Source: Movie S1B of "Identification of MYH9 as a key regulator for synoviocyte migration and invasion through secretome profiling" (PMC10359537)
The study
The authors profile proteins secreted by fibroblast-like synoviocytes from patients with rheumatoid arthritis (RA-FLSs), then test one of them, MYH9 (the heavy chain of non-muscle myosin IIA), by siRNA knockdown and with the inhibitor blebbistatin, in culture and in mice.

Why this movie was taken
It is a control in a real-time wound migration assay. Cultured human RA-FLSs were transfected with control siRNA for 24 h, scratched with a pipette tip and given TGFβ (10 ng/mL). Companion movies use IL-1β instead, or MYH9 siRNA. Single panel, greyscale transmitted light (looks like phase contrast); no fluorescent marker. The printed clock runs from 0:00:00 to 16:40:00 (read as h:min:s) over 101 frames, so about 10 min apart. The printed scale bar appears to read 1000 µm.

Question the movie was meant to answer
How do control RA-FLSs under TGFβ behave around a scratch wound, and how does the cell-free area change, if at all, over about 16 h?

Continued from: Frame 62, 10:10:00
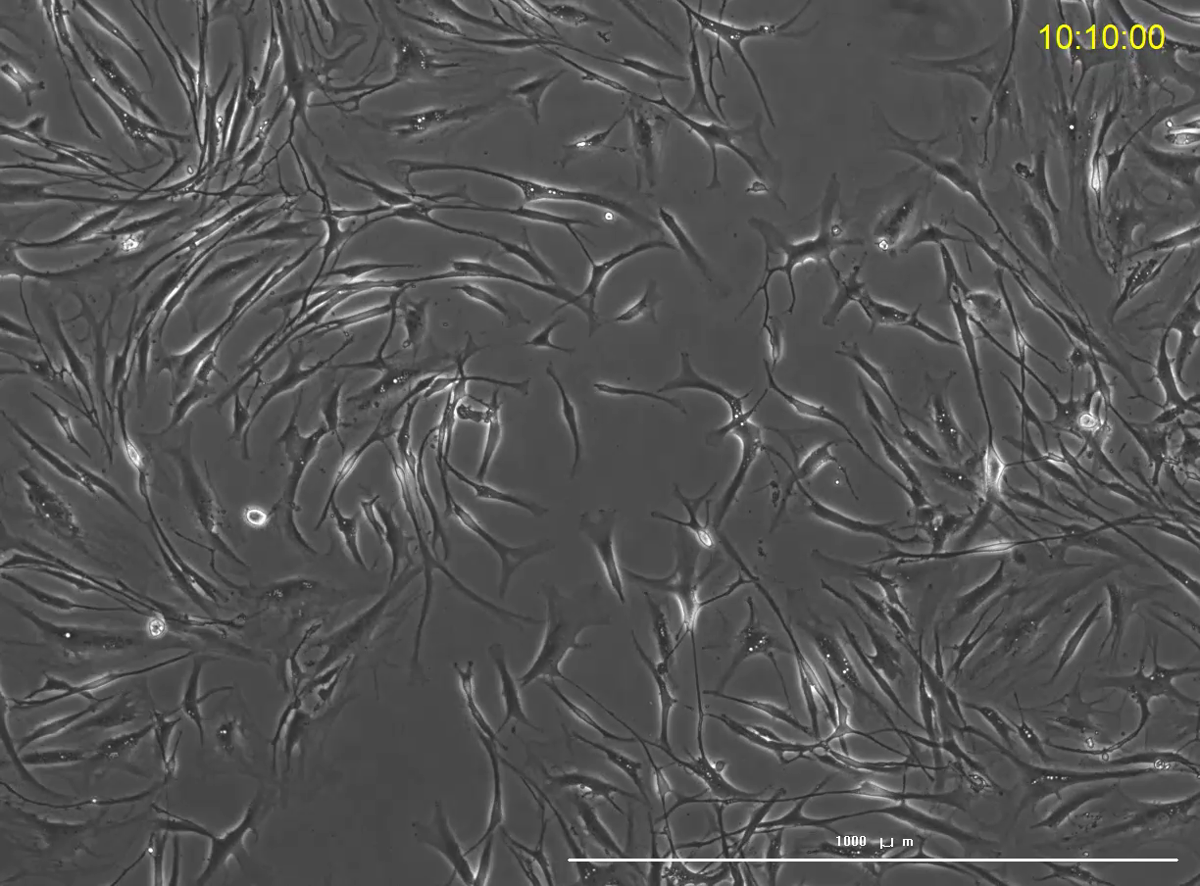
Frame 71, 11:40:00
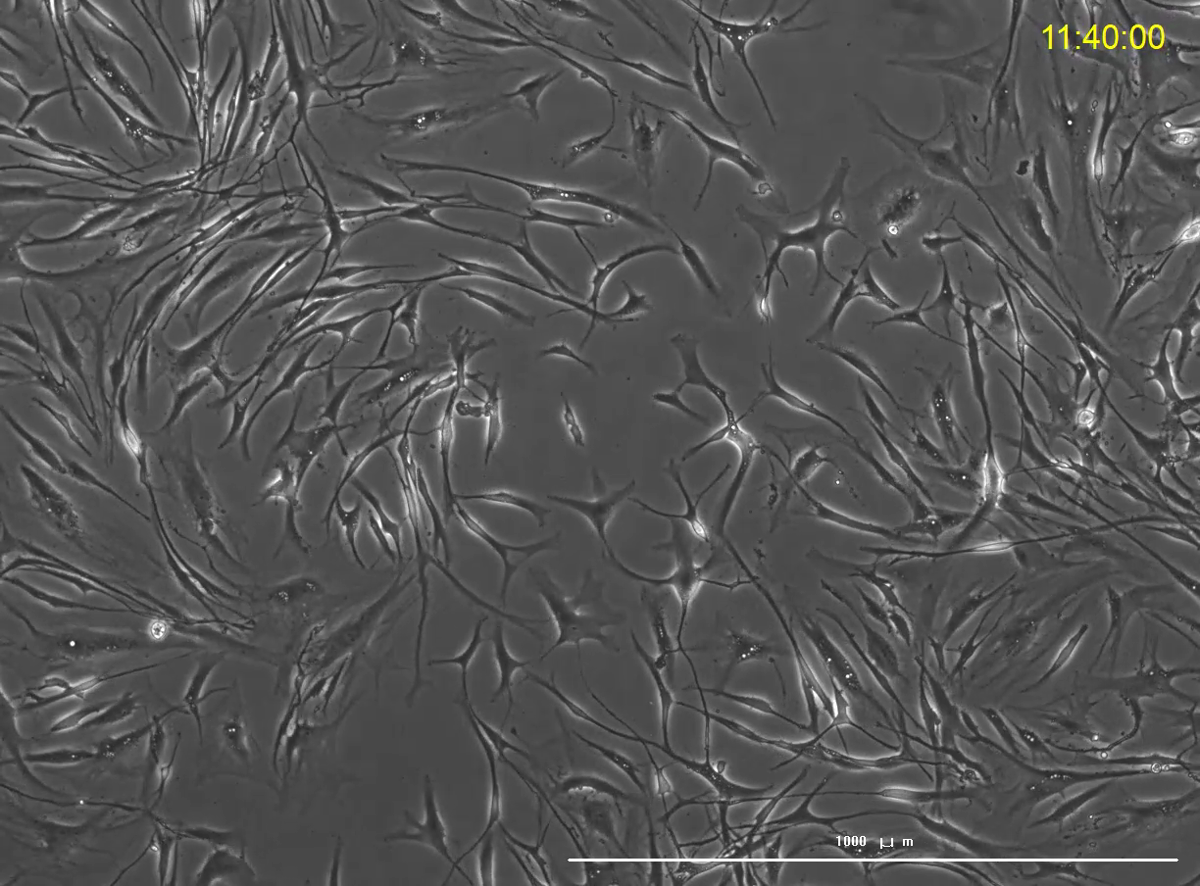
The RA-FLSs are now filling the gap's centre, but as a broken chain of individuals that gain and lose contacts. In the lower middle, the formerly spindle-like cell with a fan at its upper end becomes a three-armed star; its left arm nearly meets a left-margin cell that has swung across the gap, and its others approach right-side cells. Multiple competing fronts probably mean polarity is being reset rather than held.

Higher up, the thin spindle draws its free left end in by roughly 90 µm and shortens against the fan-bearing cell, so that contact persists but no longer reaches across the gap. On the upper right, a process linking two cells also parts and pulls back. Both fit contraction outlasting adhesion, plausibly myosin IIA-dependent.

The spindle's former companion, now alone in mid-gap, divides there. It shortens, rounds by 11:10, becomes two-lobed at 11:30, and by 11:40 two bodies lie end to end and lengthen. An invading cell can thus pause, multiply inside the gap and resume a spindle shape. Large open areas persist above and below.

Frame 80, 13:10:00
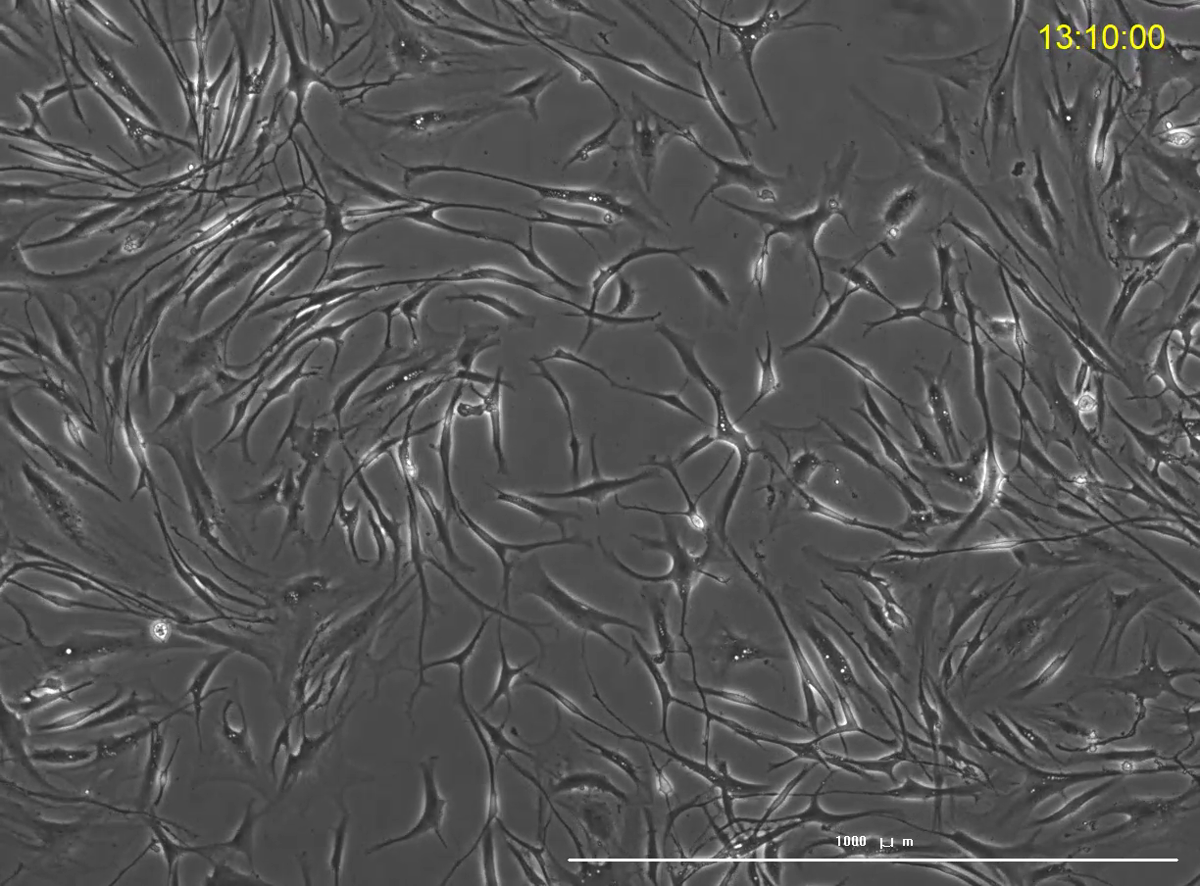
The RA-FLSs are now stretching individual cells into spanning spindles, so contacts multiply across the mid-gap while its upper and lower ends stay open. The three-armed star flattens mainly along one long axis across the gap, though it keeps a slender upward arm, and a broad, many-pointed cell below it becomes a spindle. One axis now dominates, probably as contractility suppresses most side protrusions.

The two daughters of the mid-gap division stretch apart end to end. At first they look like a single long spindle, but by 13:10 two bodies are joined only by a thin thread, as crawling in opposite directions would draw out. The upper one meets a bent neighbour. That neighbour lengthens toward the thin spindle, which re-extends leftward until their processes meet, so a chain of two cells now reaches the fan-bearing cell from the left.

Nearer the right side, a cell withdraws a tail of more than 100 µm by about 12:30, becomes compact, then re-extends upright: release here reorients the cell. Two cells behind that margin become compact by 13:00; this could be mitosis or simple contraction.

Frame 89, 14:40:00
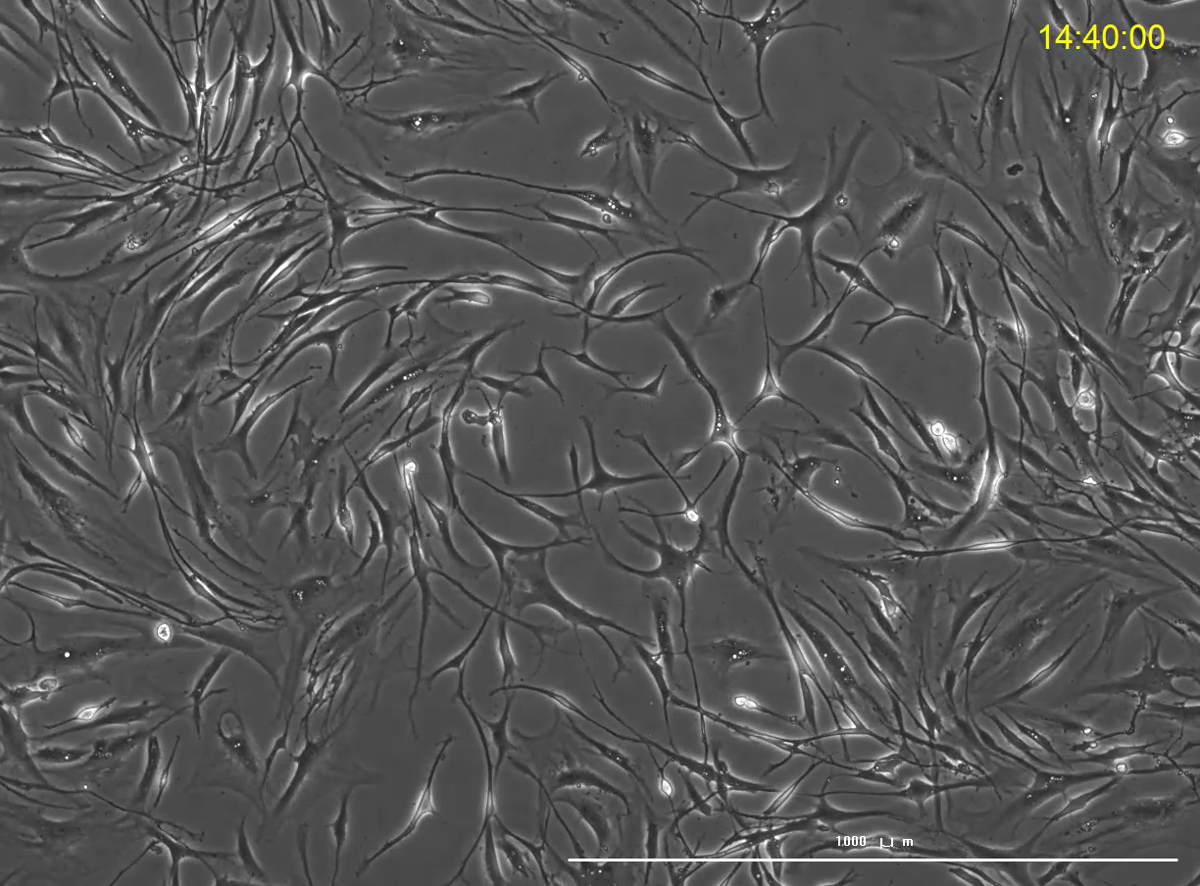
The RA-FLSs remodel their contacts across the mid-gap while divisions continue on the right, so local filling still has not become a continuous layer. The chain beside the fan-bearing cell breaks at that cell: the thin spindle lets go and recoils by about 14:10, while its other end still touches its bent partner, which stays long. Probably contraction exceeds adhesion at the weaker end, though myosin IIA activity is not visible here. The thread between the two mid-gap daughters also parts, between about 14:10 and 14:30, and each draws in its end, leaving two separate cells.

The spanning spindle below thickens and lengthens its upward arm, so polarity there remains adjustable. In the open lower gap, another cell straightens from about 195 to 260 µm end to end, covering distance with little new area.

A right-side spindle rounds by 14:00, forms a doublet by 14:20 and remains paired and compact at 14:40: a clear division. A lower cell rounds by 14:10 and is two-lobed by 14:30, a second division. Another compact cell farther right stays compact throughout without resolved daughters, so compactness alone is weak evidence of mitosis.

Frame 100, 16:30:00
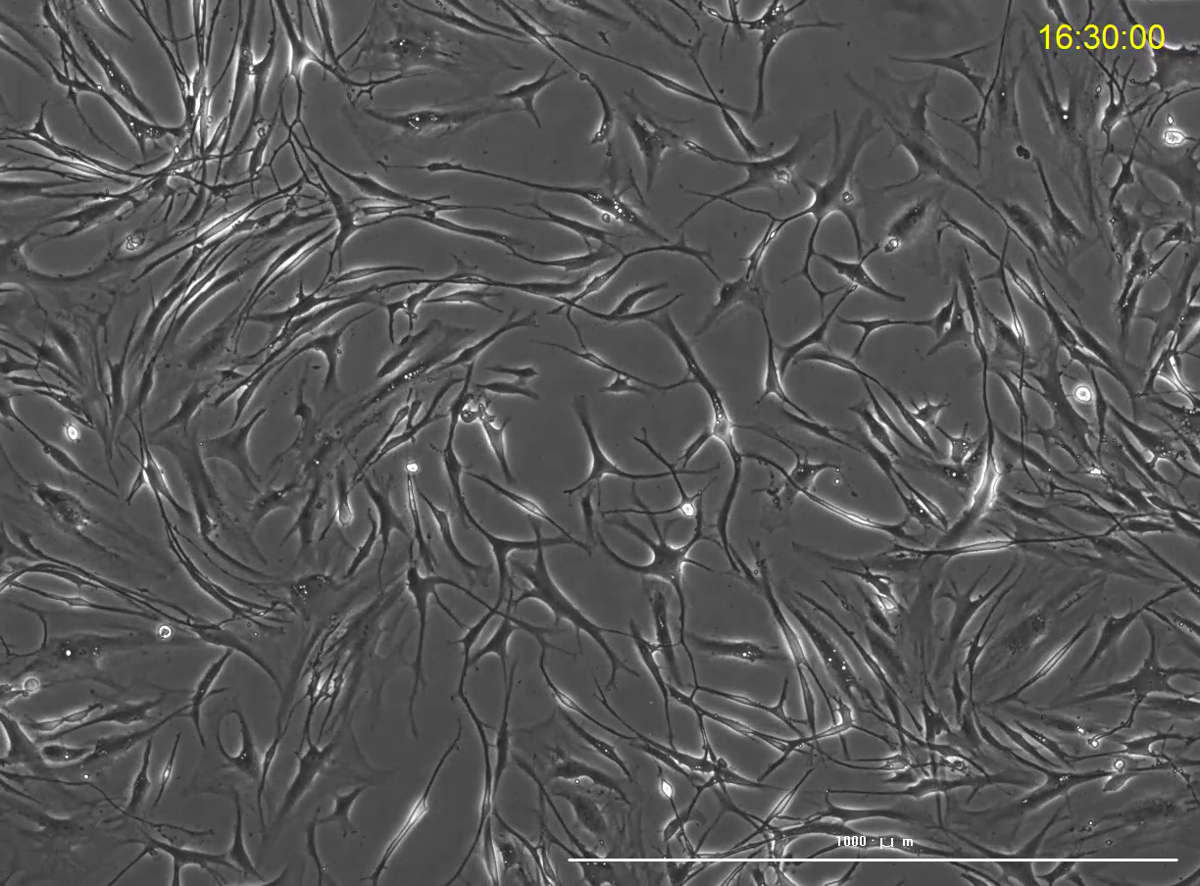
The RA-FLSs end the recording as a loose network rather than a closed layer: individual cells cross and subdivide the scratch, but sizeable openings remain, in mid-gap and especially at its upper and lower ends.

Both right-side divisions complete. The upper doublet separates between about 15:20 and 15:40, and its daughters, spiky with short processes, settle without moving far. The lower one flattens by 15:00 into two bodies, which by 15:40 are a spindle and a triangular cell. Far left, another cell forms a doublet at about 15:10, so division still occurs on both sides. A cell far behind the left margin rounds by about 16:00, possibly entering mitosis.

In mid-gap, the spanning cell withdraws its left arm by roughly 90 µm after 16:10 and keeps its upward arm, while the lower daughter of the mid-gap division shortens, passes beneath it and re-extends. Beside the fan-bearing cell, a new link forms between different processes: the bent cell's long process meets a side arm of the fan-bearing cell by about 16:20, while the former thin spindle becomes compact. Contacts thus stay provisional, probably a balance of actin protrusion, adhesion and myosin II tension. This is the baseline for the MYH9 knockdown; TGFβ's own contribution cannot be separated here.

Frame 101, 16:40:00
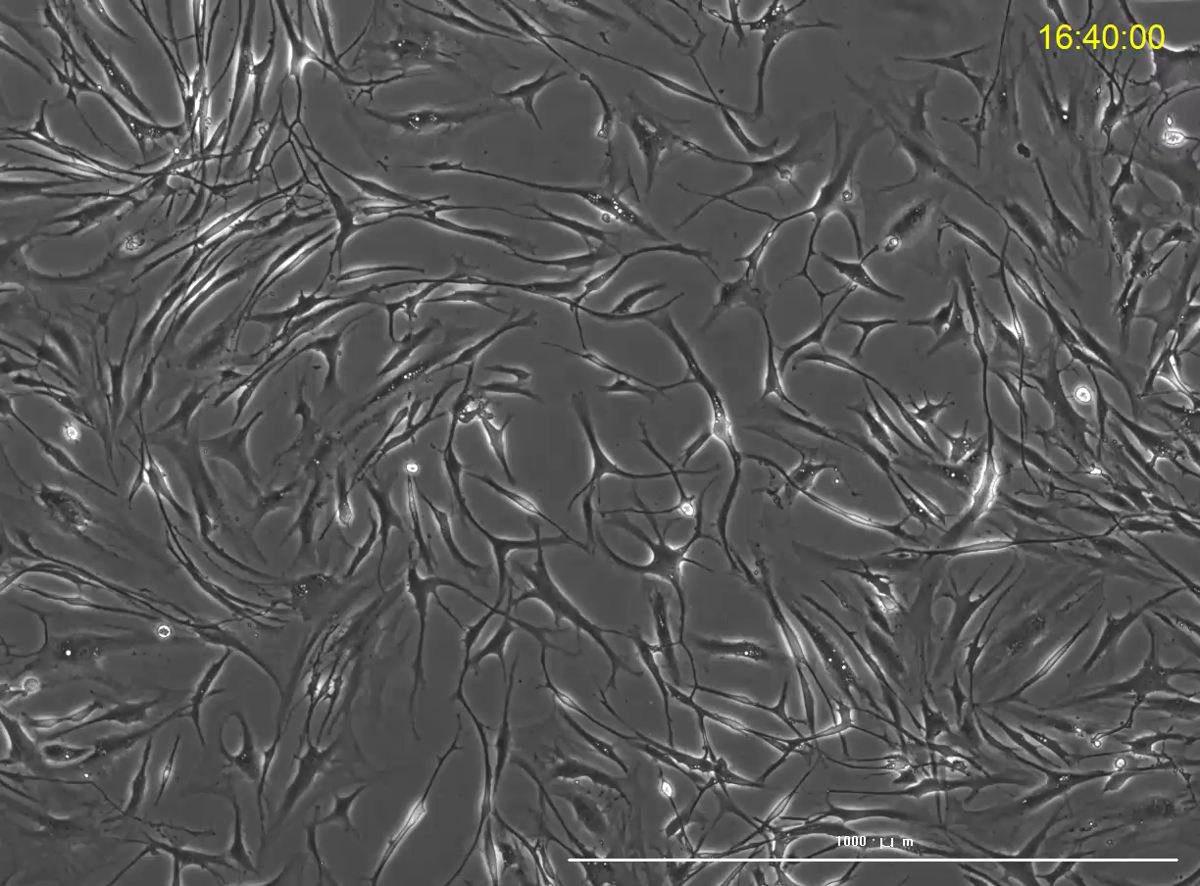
The RA-FLSs barely change over these last 10 minutes: the cell network and its openings persist, so the scratch is partly populated but not closed. Crawling these distances took hours, so near-stillness over one interval does not mean that migration has stopped.

The clearest change is a lost contact on the right side of the former gap. A short, branched cell appeared joined to its neighbour by a thin process at 16:30; now a space of roughly 20 µm separates them, and the short cell keeps its other arms. Retraction this quick fits tension overcoming a weak adhesion, probably with myosin II contributing, and repeats the make-and-break behaviour seen earlier. The link between the bent cell and the fan-bearing cell's side arm persists, with the bent cell's tip now overlapping past the arm; whether a true junction joins them cannot be told from shape alone.

The rounded cell far behind the left margin shows no resolved daughters, so its suspected mitosis stays unconfirmed as the recording ends.

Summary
RA-FLSs repopulate the scratch mainly as individual crawling cells: protrusions extend and grip, bodies follow, and tails release. In other cells, actin assembly drives protrusion and myosin IIA supports traction and rear release (PMC11395477); neither is labelled here. At 0:00 the cells flank a strip roughly half a millimetre wide. By 1:10 margin cells extend processes and re-spread, and by 2:20 a cell body clearly follows its front. Rounding, doublets and re-spreading show divisions from about 2:30 to beyond 15:00 on both sides, with eight doublets between about 6:00 and 7:00. Between 5:30 and 7:20 cells advance unevenly, some leaving their neighbours. Facing processes meet in the lower gap by about 8:50 and higher up by about 9:30. One invading cell divides in mid-gap at 11:30, and its daughters separate by 14:30. By 13:10 elongated cells subdivide the mid-gap, but they keep changing shape and losing contacts. At 16:40 a loose network occupies the former scratch, leaving openings, especially toward its upper and lower ends. The cells thus disperse into the space without rebuilding a continuous layer.

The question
The movie answers the descriptive question clearly, but the cause only partly. Control RA-FLSs under TGFβ invade individually. The cell-free part of the original strip falls to about half by 9 to 10 h and to roughly a quarter at 16:40 (20 to 30%, depending on how thin processes are counted). The 0:00 and 3:40 frames show an open strip, 8:50 shows marked narrowing with first contacts, and 13:10 and 16:40 show a network with remaining openings. Divisions add cells, so the loss of area is not purely migration. In the companion movie that file order makes MYH9 siRNA with TGFβ, about 60 to 75% of the strip stays open, and in the IL-1β control about 45 to 60%. Those are single fields with wider starting wounds, so they agree with a role for MYH9 but do not prove it. No matched control without TGFβ exists for this culture; the vehicle-only movie, from a different experiment on cells not described as transfected, nearly closes. TGFβ's effect therefore cannot be isolated.

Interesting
First, contacts across the gap repeatedly form and fail (9:30, 11:40, 13:10, 14:10, 16:20). Contractility may exceed adhesion, limiting network stability; abrupt retractions are typical of migrating fibroblasts (PMC10881163). I am confident about the retractions, less so that true junctions formed. Imaging cadherin-11, paxillin and myosin IIA, with graded blebbistatin, would test this.

Second, cells behind the left margin form curved, closely aligned streams, already hinted at 0:00 and clearer at 8:50 and 13:10. Crowding and contact guidance, or aligned matrix, may steer them. The pattern is clear, but its cause and its link to wounding are uncertain. Orientation mapping in wounded and unwounded cultures, with fibronectin imaging, would help.

Third, division feeds invasion. At least 20 divisions are resolved, including one at the gap edge and one inside the gap, and a daughter from the left-margin division at 3:40 becomes one of the first cells to touch the opposite side. MYH9 knockdown could therefore alter closure through cytokinesis as well as crawling, although other myosin II isoforms can also support cytokinesis (PMC11395477). The share of closure due to division is unknown. Nuclear tracking, EdU and a validated proliferation block would separate the contributions, with binucleate cells counted after knockdown.

